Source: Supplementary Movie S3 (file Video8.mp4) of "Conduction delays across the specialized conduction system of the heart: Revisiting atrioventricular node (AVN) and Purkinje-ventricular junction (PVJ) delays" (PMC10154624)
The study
The authors optically map electrical impulses through the specialized conduction system of Langendorff-perfused rabbit hearts, including the atrioventricular (AV) node and Purkinje-ventricular junctions.

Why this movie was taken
It follows the AV node region during sustained rapid atrial pacing (S1-S1, cycle length 150 ms). Hearts were stained with the voltage-sensitive dye di-4-ANEPPS, and blebbistatin was used to reduce motion. The right atrium was opened to expose the triangle of Koch. The AV node recordings used a CMOS camera, 100 × 100 pixels, about 5 × 5 mm, 1,000 frames/s. Single panel. The red display is not explained: it may be a fluorescence or tissue image, or a signal derived from fluorescence change (the authors map dF/dt upstrokes). No structure is labelled in the frames, and there is no clock or scale bar; playback speed is not stated.

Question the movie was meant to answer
When and where does electrical activity appear in the AV node region on successive paced beats, and does the pattern differ from beat to beat?

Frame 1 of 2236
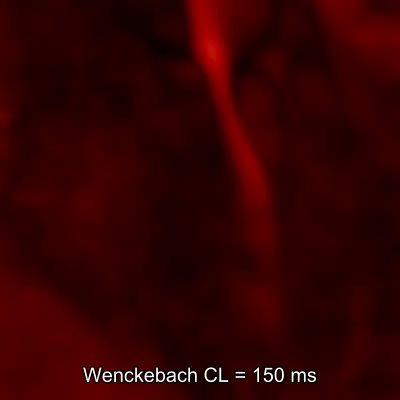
The preparation is the floor of an opened rabbit right atrium, where the atrioventricular (AV) node relays each atrial impulse to the His bundle and ventricles. In other work, nodal cells are known to depolarise slowly, largely on L-type calcium current, and to be weakly coupled by gap junctions, so the impulse is delayed there and the ventricles have time to fill. Their excitability also recovers late, outlasting the action potential itself. Pacing the atria every 150 ms makes each impulse reach tissue that has only partly recovered. In classic Wenckebach block, the delay grows over successive beats until one impulse fails; the pause then lets the node recover. The label names that pattern, but only successive beats can show it here.

In this opening frame, no activation front can be identified. A narrow cord stands out from dimmer tissue, fading along its length, with broader, moderately bright areas at two opposite margins. The cord could be a muscle or conducting strand, or connective tissue with strong dye staining, and the broader areas are possibly atrial or septal muscle. Because the signal may be resting dye fluorescence or a voltage-derived measure, brightness alone does not show that these cells are depolarised. A rise and fall repeating with the beats would.

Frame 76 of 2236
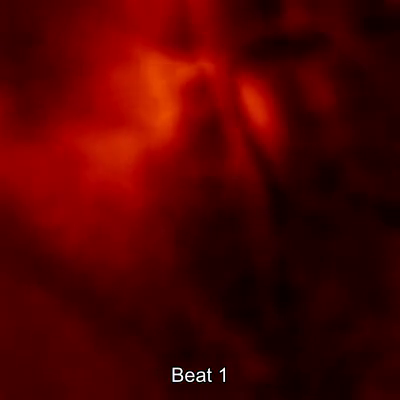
The first paced impulse, labelled Beat 1, is now crossing the region. Excitation starts along one margin, then reaches the cord, the strip beside it and the broad field within about 5 frames. This order fits atrial muscle passing excitation from cell to cell through gap junctions, with sodium current driving fast upstrokes. At one millisecond per frame and about 5 mm of tissue in view, the sweep covers some 3 mm at roughly 0.5 m/s. Rabbit atrial muscle is reported to conduct at about 0.8 m/s (PMC3572393).

The tissue that lit first has already gone dark while a weaker signal lingers in the far part of the field. That brief, travelling signal suits an upstroke (dF/dt) map better than resting fluorescence. The cord has also dimmed, so its earlier brightness was not purely fixed dye staining.

The small strip flares with the sweep, fades, and is now brightening a second time while its surroundings are dark. Slower nodal-type cells might fire late there, but contraction is another explanation. One beat cannot yet show Wenckebach delay.

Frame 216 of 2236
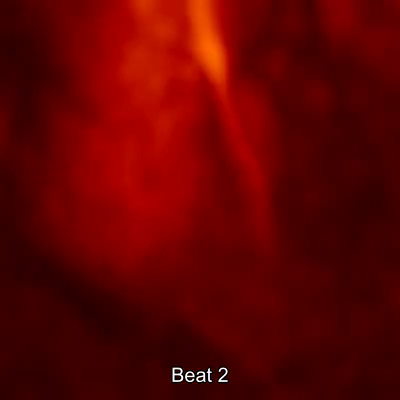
The node has carried Beat 1 through, and the ventricle has probably answered before Beat 2 enters. After the atrial flare, a compact patch gathers in the far field, moves toward the dark boundary and becomes a band along it about 39 frames after the flare. It covers roughly 1 mm in about 15 frames, some 0.06 m/s if a frame is one millisecond. That is about a tenth of atrial speed and within the 0.02–0.10 m/s reported for the rabbit slow pathway (PMC3572393), so the patch is probably nodal tissue.

About 68 frames after the band, the margin opposite atrial entry fires, followed within about 4 frames by tissue beyond the boundary. Both are dark again before Beat 2. The atrial sweep hardly touches this tissue, and in the study's sinus-rhythm recording the matching region fires about 90 frames after the atrium. It therefore fits ventricular muscle excited through the His bundle.

The strip brightens again about 30 frames after the atrial flare, then fades. The cord's glow while the field is quiet is weak beside its atrial flare. Beat 2 has now swept the field in the same order as Beat 1.

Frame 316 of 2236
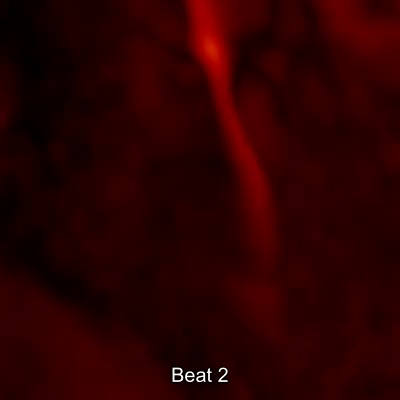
The node is carrying Beat 2 more slowly than Beat 1, the first sign of Wenckebach delay. After the fast atrial sweep, a compact patch gathers in the field, moves toward the dark boundary and forms a band along it about 70 frames after the atrial flare, against 39 in Beat 1. It travels roughly 0.06 m/s if a frame is one millisecond, far too slowly for atrial muscle and about as fast as in Beat 1. The extra delay therefore arises mainly before the patch surfaces, probably where nodal calcium channels have had too little time to recover.

The strip fires with the atrial sweep as before, but its second brightening is now weak, unlike the strong one in Beat 1. The same tissue is therefore behaving differently on successive beats, perhaps through alternans, or through contraction that differs from beat to beat.

The cord flares with the atrium and then keeps a weak glow along its length, close to its resting level.

Beyond the boundary there is only a weak glow so far. The response to Beat 1 followed the band by about 68 frames, so one to Beat 2 would still lie ahead.

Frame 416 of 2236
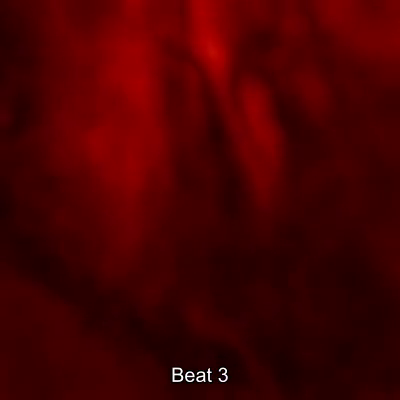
Beat 2 has probably failed to reach the ventricle although the node carried it. The response to Beat 1 followed its nodal band by about 68 frames, so one to Beat 2 was due at about the time Beat 3 entered. Tissue beyond the dark boundary instead keeps only its weak glow, about one-seventh of its earlier flare. In the study's S1–S2 recording, the authors label a similar case "No ventricular S2 beat": nodal tissue fires, but the ventricle does not. The impulse here was probably stopped beyond the visible band, in the distal node, His bundle or ventricle, which may have recovered too little in the 180 frames since Beat 1's band.

The third impulse enters from the margin on the strip's side of the cord and reaches the cord and field within about 6 frames, as expected of well-coupled atrial muscle. The field's flares in Beats 2 and 3 are 150 frames apart, so one frame is about one millisecond if pacing captures every beat.

The strip fires with the sweep, then brightens strongly again some 27–30 ms later, as in Beat 1 but unlike Beat 2. Contraction or a slower layer could cause this. Beat 3's nodal response still lies ahead.

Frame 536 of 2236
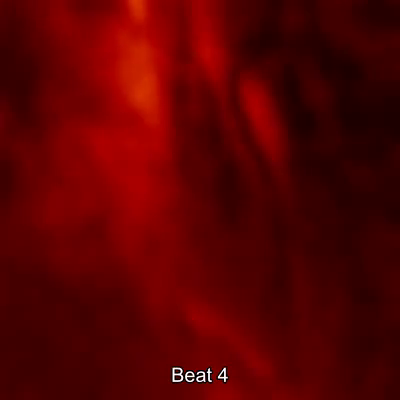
The node has carried Beat 3 with a still longer delay, and the ventricle has probably answered it just after Beat 4 enters. A compact patch emerges from the quiet field about 75 frames after Beat 3's atrial flare and forms the band along the dark boundary at about 102, against 39 in Beat 1 and 70 in Beat 2. It moves at roughly 0.05 m/s, so this is slow nodal conduction, perhaps beneath atrial muscle. The regular lengthening is what incomplete recovery of nodal calcium channels would produce.

Beat 4 then sweeps the atrial muscle from the usual margin. About 20 frames after its flare, the margin opposite atrial entry fires, followed by tissue beyond the boundary, and both are dark about 10 frames later. This comes 69 frames after Beat 3's band, the same lag as in Beat 1. It is therefore better explained as a ventricular response to Beat 3 than as a late part of Beat 4's sweep. With Beat 2 unanswered, the ventricle has now answered two of three nodal responses.

The strip fires with the sweep and brightens again briefly, but ventricular light overlaps it. The cord's glow while the field is quiet remains much weaker than its atrial flare.

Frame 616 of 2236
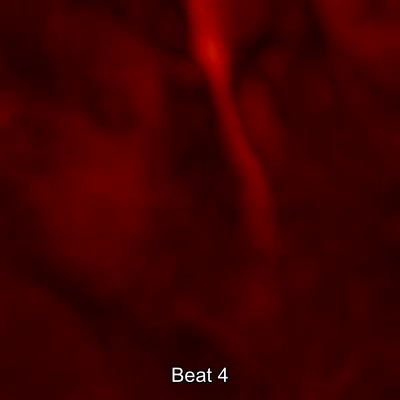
Beat 4 has passed through the fast atrial tissue, but its slow nodal response has not clearly appeared. The broad field falls nearly silent, and by about 108 frames after the atrial flare it holds only a faint, diffuse patch. Beat 3 had already formed its boundary band by about 102. The thin bright edge seen along part of the boundary early in this interval fades with the field and does not come from a moving patch, so it fits fading atrial or ventricular signal better than a new slow sweep.

Beat 3 activated the node late, so Beat 4 found its cells with even less time to recover. Incomplete calcium-channel recovery has probably delayed, weakened or stopped the impulse. Growing delay and outright block cannot yet be separated.

The strip brightens only weakly after the sweep and fades, as in Beat 2. The cord returns to a steady weak glow.

Tissue beyond the boundary stays quiet after its flare to Beat 3. That is expected while no nodal response to Beat 4 has emerged, so this silence alone does not show where the impulse is held up.

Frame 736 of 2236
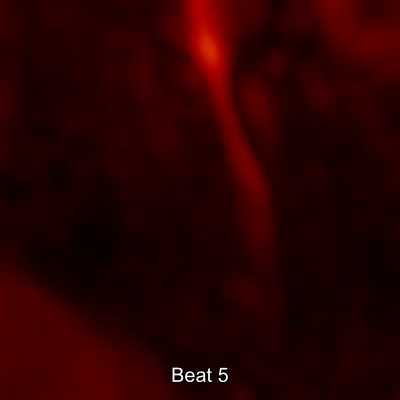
The node's response to Beat 4 probably arrived very late rather than being blocked. A patch gathers in the field from about 115 frames after Beat 4's atrial flare, becomes compact and already drifts toward the dark boundary before Beat 5's sweep crosses the field. It then peaks far more intensely than in other beats as the two overlap, and reaches the boundary about 150 frames after Beat 4. After 39, 70 and 102 frames in Beats 1 to 3, that continues the Wenckebach lengthening. Very fast conduction of Beat 5 could contribute, because the sweep hides the end of the patch's path.

Beat 5 then crosses the atrial muscle. The upper field and strip brighten again 25–50 frames later, as after other odd-numbered beats, but by about 80 frames the field is quiet and no slow patch has formed. This favours block of Beat 5 by nodal cells left refractory by Beat 4.

Tissue beyond the boundary only glows. A response to this late nodal activation was due about 70 frames after it, with no atrial sweep to hide it, and none appears. The impulse probably failed beyond the visible node, as Beat 2's did.

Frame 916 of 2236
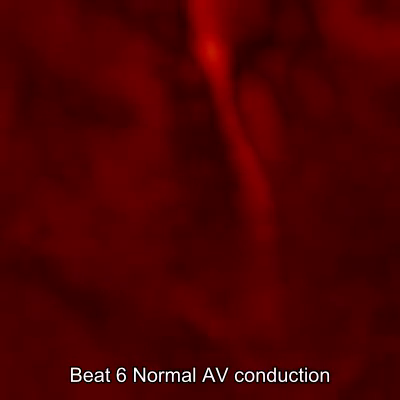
Nodal conduction has probably recovered after a dropped beat. Beat 5's impulse produces only a faint, diffuse rise in the field 100 or more frames after its atrial flare, with no moving patch and no boundary band. The slow pathway, activated very late by Beat 4, was probably still refractory, so Beat 5 faded out. The skipped activation would give nodal calcium channels time to recover.

Beat 6 then enters from the usual margin, and the cord, strip and field flare together. A bright patch gathers in the field and becomes a band along the dark boundary about 54 frames after the flare, compared with about 102 in Beat 3 and probably 150 in Beat 4. This lengthening, failure and reset fit Wenckebach, and the label's "Normal AV conduction" agrees.

Tissue beyond the boundary never flares in this interval, so neither Beat 5 nor the late nodal response to Beat 4 reached the ventricle here. Beat 6's own ventricular response, if it keeps the 68–69 frame lag seen after Beats 1 and 3, still lies just ahead. The widespread rise at the end is too early for the next paced beat. It could be scattered light from a response beginning at the edge of the view.

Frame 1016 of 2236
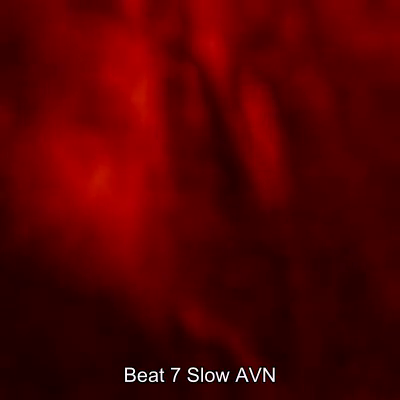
Beat 6 has probably reached the ventricle, and the node is now carrying Beat 7 more slowly. The margin opposite atrial entry fires about 121 frames after Beat 6's atrial flare, followed about 4 frames later by tissue beyond the dark boundary, and both are dark again by about 133. Such a brief, intense signal is expected of a fast sodium-driven upstroke. It precedes Beat 7's atrial entry and follows the nodal band by about 70 frames, as after Beats 1 and 3, so it fits septal muscle excited through the His bundle. Two earlier nodal responses, to Beats 2 and 4, had no such sequel. Ventricular answers are therefore alternating, as a 2:1 link below the visible node would produce.

Beat 7 then crosses the atrial field, cord and strip together, and the strip brightens strongly again about 30 frames later. About 58 frames after the field's flare, a diffuse patch is spreading toward the boundary, but only a faint edge lights there; Beat 6 already had its band by 54. Incomplete calcium-channel recovery probably explains the delay, matching the label "Slow AVN".

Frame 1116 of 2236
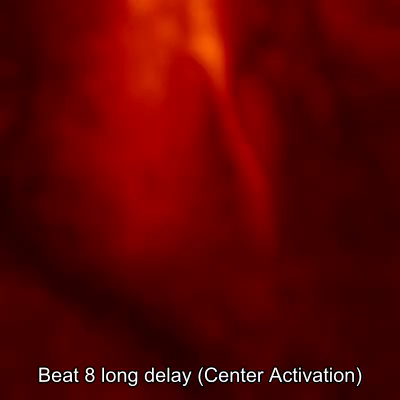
The node has conducted Beat 7, but more slowly than Beat 6, so a second Wenckebach cycle is probably building. The diffuse patch moves on and concentrates in a band along the dark boundary about 77 frames after the atrial flare, compared with 54 in Beat 6, and has nearly faded 16 frames later. With only 150 ms between impulses, incomplete recovery of nodal calcium channels probably slows this stretch, while atrial timing stays fixed.

The ventricle does not answer. A response 70 frames after the band was due as Beat 8 entered, but tissue beyond the boundary shows only its weak glow. Because Beat 6 was answered and Beat 7 was not, although the node carried both, the alternate failure probably lies beyond the visible nodal tissue. Distal nodal or His cells, or septal muscle, may need longer than the 173 ms between these two bands to recover.

The cord glows weakly while the field is silent, well below its atrial flare. Beat 8 enters from the usual margin and excites the field about 150 frames after Beat 7. Its labelled "long delay" and "Center Activation" concern what follows, and neither can be judged yet.

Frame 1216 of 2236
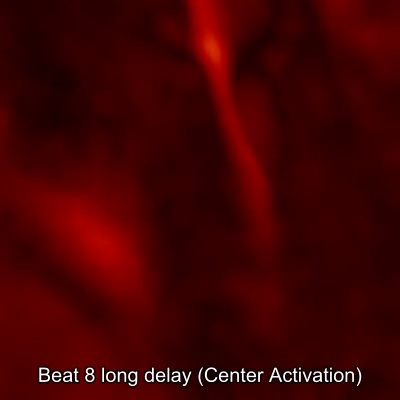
The node is carrying Beat 8, but more slowly again, so the second Wenckebach cycle continues to build. A compact patch is approaching the dark boundary about 108 frames after the atrial flare, when Beat 6 had its band at 54 and Beat 7 at 77. The strip, cord and field all fired within a few frames of one another, so the added delay lies beyond this fast tissue. Incomplete calcium-channel recovery probably explains it.

The slow response arises as a faint, isolated patch about 85 frames after the flare, while the rest of the field is nearly silent, then grows and moves toward the boundary at roughly 0.05 m/s. That is close to its speed in earlier beats. The label's "Center Activation" may refer to this patch. With no surface front leading to it, the impulse probably travelled through deeper nodal tissue, or in too few cells to detect, before surfacing.

The strip's second brightening is weak, as after other even-numbered beats.

Tissue beyond the boundary shows only a weak glow. If it follows the band by about 70 frames, its response would come after Beat 9 enters, so ventricular conduction cannot yet be judged.

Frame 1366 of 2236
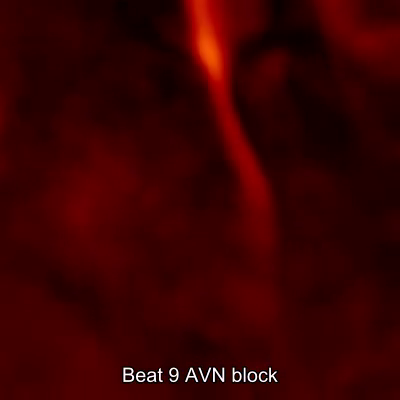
The ventricle probably answers Beat 8 just as Beat 9 is failing in the node. Beat 8's patch completes its path as a boundary band about 114 frames after its atrial flare. Beat 9 then excites the atrial field, cord and strip. About 25 frames after the field's flare, the margin opposite atrial entry fires, and tissue beyond the dark boundary follows about 4 frames later; both are dark again within about 10. This is 67 frames after Beat 8's band, the same lag as in Beats 1, 3 and 6, so it fits septal muscle excited through the His bundle rather than a late atrial sweep. The response can overlap the next atrial beat, yet it stays easy to see. The silence after Beat 7 therefore probably reflects a real failure to reach this muscle.

Beat 9 leaves a fading streak in the upper field, then a faint diffuse patch that stays put. It has not become a boundary band by about 106 frames, close to the time of Beat 8's. Beat 8's late activation probably left nodal cells refractory, with too little calcium current to carry Beat 9 onward. The label says "AVN block", but Beat 4's probable response near 150 frames means a still longer delay is not yet excluded.

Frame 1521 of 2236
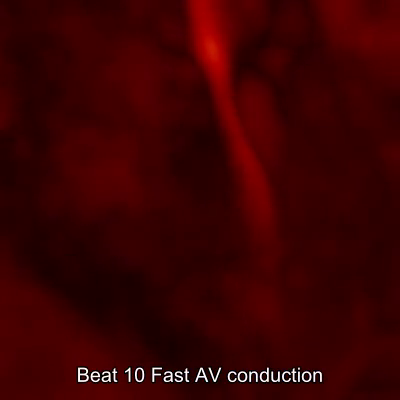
Beat 9 has probably died in the node, and the rest has let Beat 10 through fast. More than 120 frames after Beat 9's atrial flare, its faint patch is still diffuse and has formed no boundary band.

Beat 10 then excites the atrial tissue. As the sweep fades, a bright compact patch remains in the field about 11–15 frames after the flare, moves down and forms a short band along the dark boundary by about 20. That is the shortest nodal delay so far, against 39 in Beat 1 and 54 in Beat 6, and it fits the label "Fast AV conduction" and well-recovered calcium channels. A very late remnant of Beat 9 could have given the patch a head start, but the field shows no clearly moving patch beforehand, unlike the one that preceded Beat 5.

The ventricle does not answer. A response about 70 frames after this band would meet a silent field with nothing to hide it, yet tissue beyond the boundary only glows. Fast nodal conduction therefore did not secure ventricular capture. Since Beat 8 was answered, this continues the alternation and again places the failure beyond the visible node. The strip's second brightening is weak, as after other even-numbered beats.

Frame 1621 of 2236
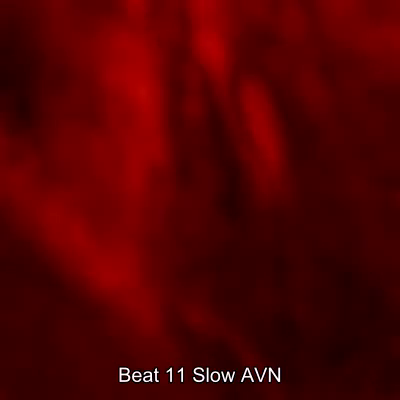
The node is carrying Beat 11 with modest delay as the third Wenckebach cycle develops. Excitation again enters from the usual atrial margin, then crosses the cord, strip and field within about 5 frames. The field dims about 17 frames after its flare, then brightens again by 33–45 in two patches: one near the cord, the other closer to the dark boundary. By about 58, a band lies along that boundary while the patches fade. This second rise suggests that slower nodal tissue fires after the atrial muscle above it, as calcium current brings weakly coupled cells to threshold.

The band comes about 38 frames later than Beat 10's, slightly later than Beat 6's 54 and earlier than Beat 7's 77. The label "Slow AVN" fits a node recovering less fully than before Beat 10.

The strip fires with the atrial sweep and brightens strongly again about 33 frames later, so early timing is unchanged. The patch near the cord rises at much the same time, as it does after other odd-numbered beats, and probably belongs to that alternating pattern rather than to the nodal path. Tissue beyond the boundary stays quiet, as expected before Beat 11's response is due.

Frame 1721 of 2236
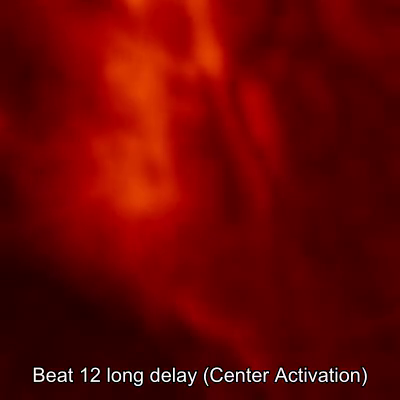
The node has probably delivered Beat 11 to the ventricle. The margin opposite atrial entry flares about 125 frames after Beat 11's atrial flare, and tissue beyond the dark boundary follows about 4 frames later, 71 after the nodal band. Both are dark again just before the atrial entry margin lights. This nearly repeats Beat 6's timing and again fits septal muscle firing a fast sodium upstroke once the impulse leaves the His bundle. The weak glow there beforehand barely changes, so it is probably not activation. Beat 10 reached the node faster but had no ventricular answer, so nodal delay alone does not decide which beats get through. The alternation points to a separate recovery limit beyond the visible node.

The cord brightens modestly between the nodal band and the ventricular flare, as a His-connected strand might, but it also did so after Beat 9 probably blocked. Slow recovery or movement remains likelier.

Beat 12 has now excited the atrial field about 150 frames after Beat 11. Its labelled long delay and central activation still lie ahead.

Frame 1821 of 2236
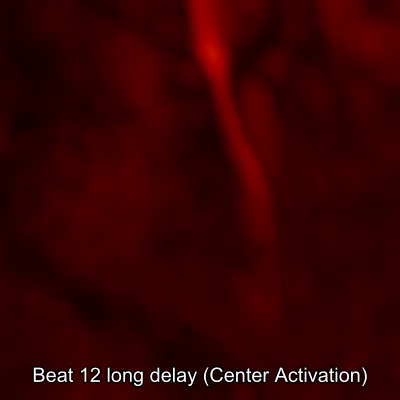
The node is carrying Beat 12, but more slowly than Beat 11, so the third Wenckebach cycle is building. The atrial tissue fires and dims on schedule, so the added delay again lies farther along the path. A compact patch gathers mid-field by about 60–70 frames after the flare, when Beat 11's boundary band had already formed at 58. The patch reaches the dark boundary and peaks there as a band at about 85, then fades along it. If the earlier scale holds, it moves about 0.7 mm in 12 ms, or roughly 0.05 m/s, which suits weakly coupled nodal cells relying on calcium current.

This delay resembles Beat 7's 77 frames and falls short of Beat 8's 114, despite the same "long delay" label. The patch emerges from lingering field signal, so unlike Beat 8's it needs no hidden deep route. The strip's second brightening is weak, as after other even-numbered beats.

Tissue beyond the boundary only glows weakly. At the earlier lag of 67–71 frames, a response would still lie ahead, near Beat 13's atrial entry.

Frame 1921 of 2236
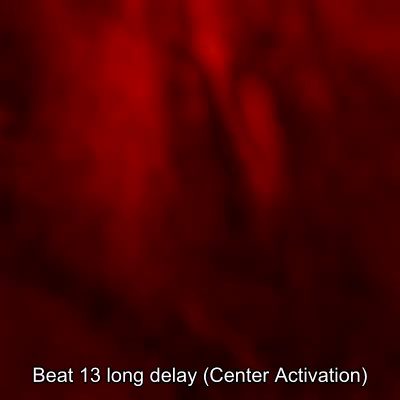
Beat 12 has probably failed to reach the ventricle, and the node is holding Beat 13 back as more advanced Wenckebach delay predicts. Beat 12's ventricular response was due about 70 frames after its nodal band, just as Beat 13's atrial flare peaked. Neither tissue beyond the dark boundary nor the margin opposite atrial entry flares then, although the response to Beat 8 was plain even during an atrial beat. Beat 11 was answered, so the alternation continues.

The atrial entry margin fires intensely, and excitation reaches the field and upper cord about 5 frames later. The strip flares with them and brightens strongly again about 33 frames later, so early timing is unchanged and any extra delay still lies beyond it.

The upper field brightens a second time at about 50 frames, as after other odd-numbered beats. By 61 frames only a diffuse, fading streak is left, whereas Beat 12 was gathering a mid-field patch at this stage and Beat 11 already had its band. The faint edge along the boundary is not the nodal band, so neither the labelled long delay nor central activation can be confirmed yet.

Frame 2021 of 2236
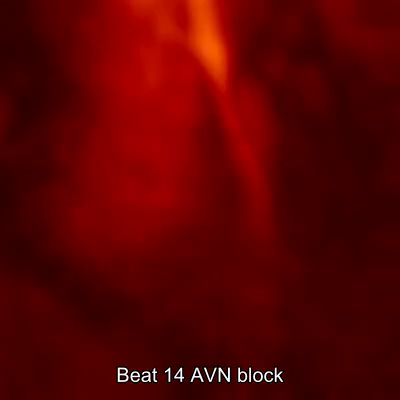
The node has carried Beat 13 through with a very long delay, and Beat 14 now arrives before its cells have had much time to recover. After the atrial field falls silent, an isolated patch emerges faintly about 95 frames after the atrial flare, is compact by 113–121 and forms the boundary band at about 128, against 85 in Beat 12 and 58 in Beat 11. Only Beat 4's probable response came later.

The patch takes about 20 frames to reach the boundary, roughly 0.04 m/s on the earlier scale and only slightly slower than in Beat 12. The added delay therefore builds mainly before it surfaces, probably in deep or weakly coupled nodal cells whose calcium channels have not recovered. Its emergence from silent tissue fits "Center Activation" and a hidden route, as in Beat 8.

Beat 14 fires the usual atrial margin, then reaches the field only about 24 frames after that band. Refractory nodal cells make the labelled block plausible, but it is not yet shown. Beat 13's ventricular response, if any, should still lie ahead.

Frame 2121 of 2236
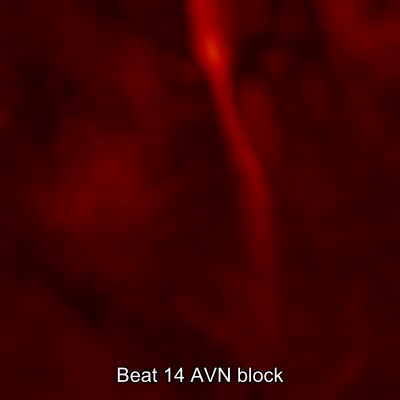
The ventricle has probably answered Beat 13 while Beat 14 is failing in the node. About 41 frames after Beat 14's atrial flare, tissue at the margin opposite atrial entry lights intensely, and tissue beyond the dark boundary follows about 4 frames later; both are dark within about 10. This comes 69 frames after Beat 13's nodal band, within the 67–71 seen in Beats 1, 3, 6, 8 and 11. Because the flare keeps step with the band while its timing after atrial activation varies widely, a late atrial sweep is much less likely than septal muscle excited through the His bundle. With Beats 11 and 13 answered but 12 not, it still follows every second nodal response.

The strip fires with the atrial sweep as usual, so Beat 14 reached the early tissue. Beyond it, only a faint, diffuse patch remains in place, and the weak boundary edge fades. By 109 frames after the flare there is no compact patch, whereas Beat 13's was compact by then. Nodal cells left refractory by Beat 13 probably stopped the impulse, as in Beat 9, but Beat 13's band came at 128, so very late conduction is still possible. If Beat 14 is blocked, this cycle conducted four beats, one more than the previous cycle.

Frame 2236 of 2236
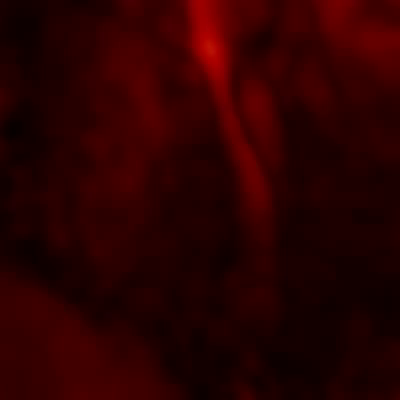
The node has almost certainly dropped Beat 14, and the rested pathway carries the next impulse quickly. Until Beat 15's sweep begins, more than 130 frames after Beat 14's atrial flare and later than Beat 13's band, the field holds only a diffuse patch that never moves or forms a band. An unlabelled Beat 15 then excites the atrial field, cord and strip strongly.

About 20 frames after this flare, the upper field is still active. By 27–31 a compact patch has gathered lower down; it moves to the dark boundary and forms a band there at about 45, then fades. This is far shorter than Beat 13's 128 frames and lies between Beat 10's 20 and Beat 6's 54, as expected if the skipped activation let nodal calcium channels recover. The strip's second brightening peaks near 27 frames and then fades, as after other odd-numbered beats.

Tissue beyond the boundary only glows weakly; any response would be due after the movie ends. Across three cycles, early atrial timing stays steady while the slow pathway lengthens, fails and resets, which fits Wenckebach block within the node. The ventricle answers only every second nodal response, which suggests a second limit farther along.

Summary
Paced impulses enter at one atrial margin and cross the cord, strip and broad field within about 5–6 frames, at roughly 0.5 m/s. They continue through slower tissue, a patch that moves to the dark boundary at about 0.04–0.06 m/s, toward septal muscle. Reported rabbit speeds are about 0.8 m/s for atrium and 0.02–0.10 m/s for the slow nodal pathway (PMC3572393). The atrial field fires 15 times, every 150 frames, so one frame is about 1 ms if pacing captures every beat.

Beyond this steady input, delay builds. The boundary band follows the atrial flare by about 39, 70 and 102 ms in Beats 1–3 and probably 150 in Beat 4; Beat 5 probably blocks. It then takes 54, 77 and 114 ms in Beats 6–8, and Beat 9 blocks. It takes 20, 58, 85 and 128 ms in Beats 10–13, Beat 14 blocks, and Beat 15 takes 45. Patch speed changes little, so most of the delay arises before the patch surfaces.

The ventricle responds less often than the node. Tissue beyond the boundary flares only six times, 67–71 ms after the bands of Beats 1, 3, 6, 8, 11 and 13. The nodal responses between them, in Beats 2, 4, 7, 10 and 12, have no flare.

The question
The movie answers it well for the visible tissue. Activity appears first at the atrial margin, then in the cord, strip and field, then in the nodal patch and band, and last in the ventricular margin and the tissue beyond the boundary. Atrial timing is stable; nodal timing lengthens, fails and resets over cycles of 5:4, 4:3 and 5:4. Ventricular responses alternate on top of this, giving two for every five atrial beats.

Uncertainty remains about Beats 4 and 5. A patch was already moving when Beat 5's sweep arrived, favouring very late conduction of Beat 4, but fast conduction of Beat 5 could contribute. A late remnant of Beat 9 could likewise have helped Beat 10. Either way, about 12 nodal responses follow 15 atrial beats. Without an electrogram, ventricular identity rests on timing and on the study's sinus-rhythm recording, where the matching region fires about 90 frames after the atrium.

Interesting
1. Nodal Wenckebach seems to be combined with 2:1 block farther along, in the distal node, His bundle or ventricle. In the study's S1–S2 recording, a labelled nodal response also lacks a ventricular beat. Visible nodal intervals are about 175–210 ms, so recovery beyond the node may need longer. Confidence is high for the alternate flares and moderate for the site. In unstained-node terms this is not inevitable at this rate: control rabbit hearts had a mean atrial-pacing-to-ventricle time of 131 ms at a 150 ms cycle, while 2:1 block was common in acidosis (PMC4070392). His and ventricular electrograms would locate it.

2. Atrial tissue alternates. After every odd beat, tissue beside the cord and near the entry margin darkens deeply, whereas after even beats it does not, and the strip and upper field usually brighten a second time 25–50 ms later. The pattern runs through all 15 beats, separate from the nodal cycles and the ventricular responses. Rabbit atrial myocytes show pacing-induced action potential and calcium alternans (PMC10209431). Confidence is high for the alternation and low for its cause, since contraction could alternate too. Simultaneous voltage and calcium mapping with motion correction would test it.

3. The strip fires with the atrial sweep, so its later brightening is a second event, not its first activation. It could be a slower layer or movement. Confidence is high for timing and low for identity. Microelectrode recording and Cx43 and HCN4 staining would help.

